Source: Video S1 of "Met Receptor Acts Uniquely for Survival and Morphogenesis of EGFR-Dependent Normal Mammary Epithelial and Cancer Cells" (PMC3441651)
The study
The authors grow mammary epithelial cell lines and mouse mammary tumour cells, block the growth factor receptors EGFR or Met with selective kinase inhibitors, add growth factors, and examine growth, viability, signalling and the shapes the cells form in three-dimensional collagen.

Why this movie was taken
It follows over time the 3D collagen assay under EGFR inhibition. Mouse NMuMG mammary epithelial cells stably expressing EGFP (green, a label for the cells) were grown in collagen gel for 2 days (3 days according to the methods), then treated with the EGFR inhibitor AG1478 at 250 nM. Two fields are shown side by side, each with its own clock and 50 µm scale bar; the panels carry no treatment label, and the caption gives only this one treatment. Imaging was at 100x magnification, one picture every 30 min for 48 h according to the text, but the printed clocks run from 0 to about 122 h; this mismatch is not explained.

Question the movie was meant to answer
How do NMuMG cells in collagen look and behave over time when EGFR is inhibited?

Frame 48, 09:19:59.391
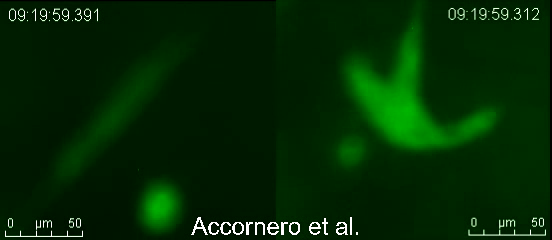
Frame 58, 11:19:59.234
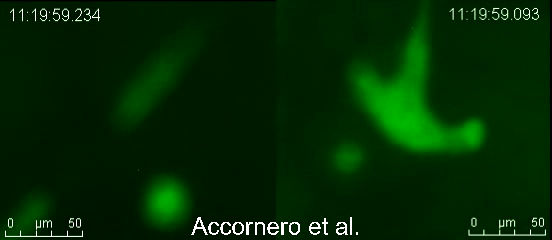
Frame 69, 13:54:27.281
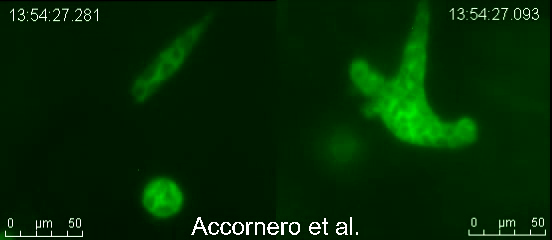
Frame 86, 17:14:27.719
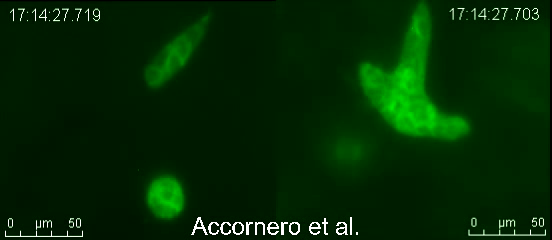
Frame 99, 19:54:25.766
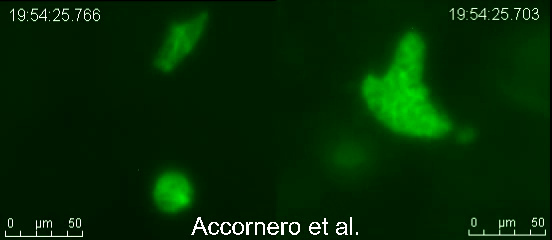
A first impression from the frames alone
Groups break up in the order they round up, after a similar delay of roughly half a day. Seen: the shorter spindle is nearly round by about 08:40 and breaks up from 101:06 (about 25.1 h if the leading 1 is a day count), a lag of about 16 h. The longer spindle is a compact oval at 21:54 and turns knobbly at 113:46 (37.8 h), about 16 h later, or about 10 h after it is fully round near 103:46. The branching group is a compact oval at about 109:46 (33.8 h) and turns knobbly near 122:08 (46.1 h), about 12 h later. All groups had the drug for the same time, so a death timer started by drug addition alone would not space them this way. Inference: loss of elongated, matrix-gripping shape may start a delay to death, as in anoikis-like signalling. Group size is an alternative cause of the order. There are only three groups, and the lag depends on how 'compact' is defined.

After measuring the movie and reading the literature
No fixed delay between cell rounding and break-up
Three mammary cell groups given an EGFR blocker pulled in, rounded up and later fell apart one after another, but the apparent constant delay depends on how the two events are defined, and of two large structures measured in the sister movie one broke up while still long and thin and the other compacted early yet was still in one piece at the end.

Without its EGFR signal, a mammary cell group in collagen pulls in its extensions, becomes compact and later comes apart. The first reader proposed that groups come apart in the order they round up, after a similar delay, as if loss of grip on the matrix started a countdown. Nothing in these files tests that cause: there is no death marker and no change of adhesion or shape. What can be tested is the timing, and it goes against a fixed delay.

The sequence itself is visible in 3 of 3 groups of Video S1. The leading 1 of the late clock is a day count. The shorter spindle is compact by 6-9 h and knobbly at 25 h; the longer one is compact at 21-25 h and broken at 38 h; the branching group compacts last.

The delay is less secure. One circularity rule gives lags of 20, 17 and 12 h. Break-up by solidity swaps the second and third groups. The branching group sheds a rim of pieces in the same frame in which the longer spindle breaks; its core closes again and crumbles only at 46 h, so the first reader's time is the last stage of a process that began 8 h earlier.

Video S2 carries the same focus jumps at a constant offset and is very probably the same run. Under the inhibitor, a long cord stays a single thin object until about 33 h, then splits into pieces 6 and 10 times longer than wide; the rescued and untreated networks show no such loss. A branched group beside it compacts by about 14 h but is still one piece more than 30 h later, having become a spindle again. These are the kinds of case the first reader said would refute the idea.

Counting all seven groups followed, six broke up, five of them after compacting. So compaction usually comes first, and a weak influence of matrix grip remains possible. The cord has limits as a counterexample: its surface turns knobbly first, it leaves the field, and its last pieces do round up. Group size alone fails for one pair of similar area that broke 12 h apart.

The best-supported reading is that retraction and break-up are both results of EGFR loss, with wide variation between groups. The paper reports death of all cells in collagen and shows endpoint pictures, with no order or lag. An adhesion-EGFR-survival link is already known. What remains is the movie's intended result.

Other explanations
1. Rounding starts a fixed delay to death, anoikis-like (about 5% as a clock for all groups; about 20% that loss of matrix grip merely speeds death). For: 5 of 6 break-ups follow compaction; adhesion, EGFR and Bim are linked in MCF-10A; the paper's 2D NMuMG still increase under AG1478 in the MTT assay (Fig. 2A) whereas all are reported to die in collagen, which could fit a role of matrix context but has other explanations. Against: the cord (1 of 6 break-ups) and group B; S1 lags are not constant.

2. Group size or cell number sets the order (about 25% as a contributor). For: the largest S1 group finishes last. Against: round cluster and longer spindle have similar compact areas at 23.8 h (355 and 345 um2) yet break about 12 h apart. One pair only.

3. Time since drug with broad spread, rounding and death being parallel outcomes (about 60%, a form of the main reading). For: the 3 S1 groups and the cord all break in about 25-46 h. Against: no drug or signalling readout per group; untested.

4. Focus or threshold artefact creates the order (under 10%). For: refocus at 13.9 and 23.8 h changes outlines; the second and third places swap with the measure. Against: break-up is plain by eye.

5. Chance match of two rankings of three: 1 in 6.

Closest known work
PMC3441651 (source; passages opened): same cells, drug and collagen, reports death of all cells; no timing, order or lag.
PMC4669778 (passages opened), the nearest mechanistic paper opened: detachment-induced death in mammary cells; states that in MCF-10A loss of adhesion lowers EGFR and raises Bim, citing Reginato et al. 2003, which I did not open. Same: EGFR, adhesion and survival linked. Differs: suspension culture, no EGFR inhibitor in collagen, no shape-to-death lag.
PMC9323815 (abstract only): micropatterned breast cancer cells with doxorubicin; apoptosis fell with spreading area, unchanged by elongation.
PMC6303304 (abstract only): variable single-cell timing of apoptosis after drug, non-adherent cells.
Left as new: only the descriptive timings of a few groups, with no general rule.

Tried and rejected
Constant lag under several definitions of rounding and break-up: not stable. Fluorescence as a death marker: rejected, since focus and loss from the plane alter it in all groups. First automatic S2 time map ran up to about 1 h late; corrected using the clock gaps, conclusion unchanged. Cord kymograph on a fixed path: steps at refocus and top rows not interpreted; the split was re-measured as connected objects, with control panels as comparison. The S1 rim-texture measure rises at frame 189 but also has a high early value (3.64 at frame 150) and varies later, so it supports the visual reading only weakly. Ten literature searches found no direct match for shape loss starting a timed death in collagen.

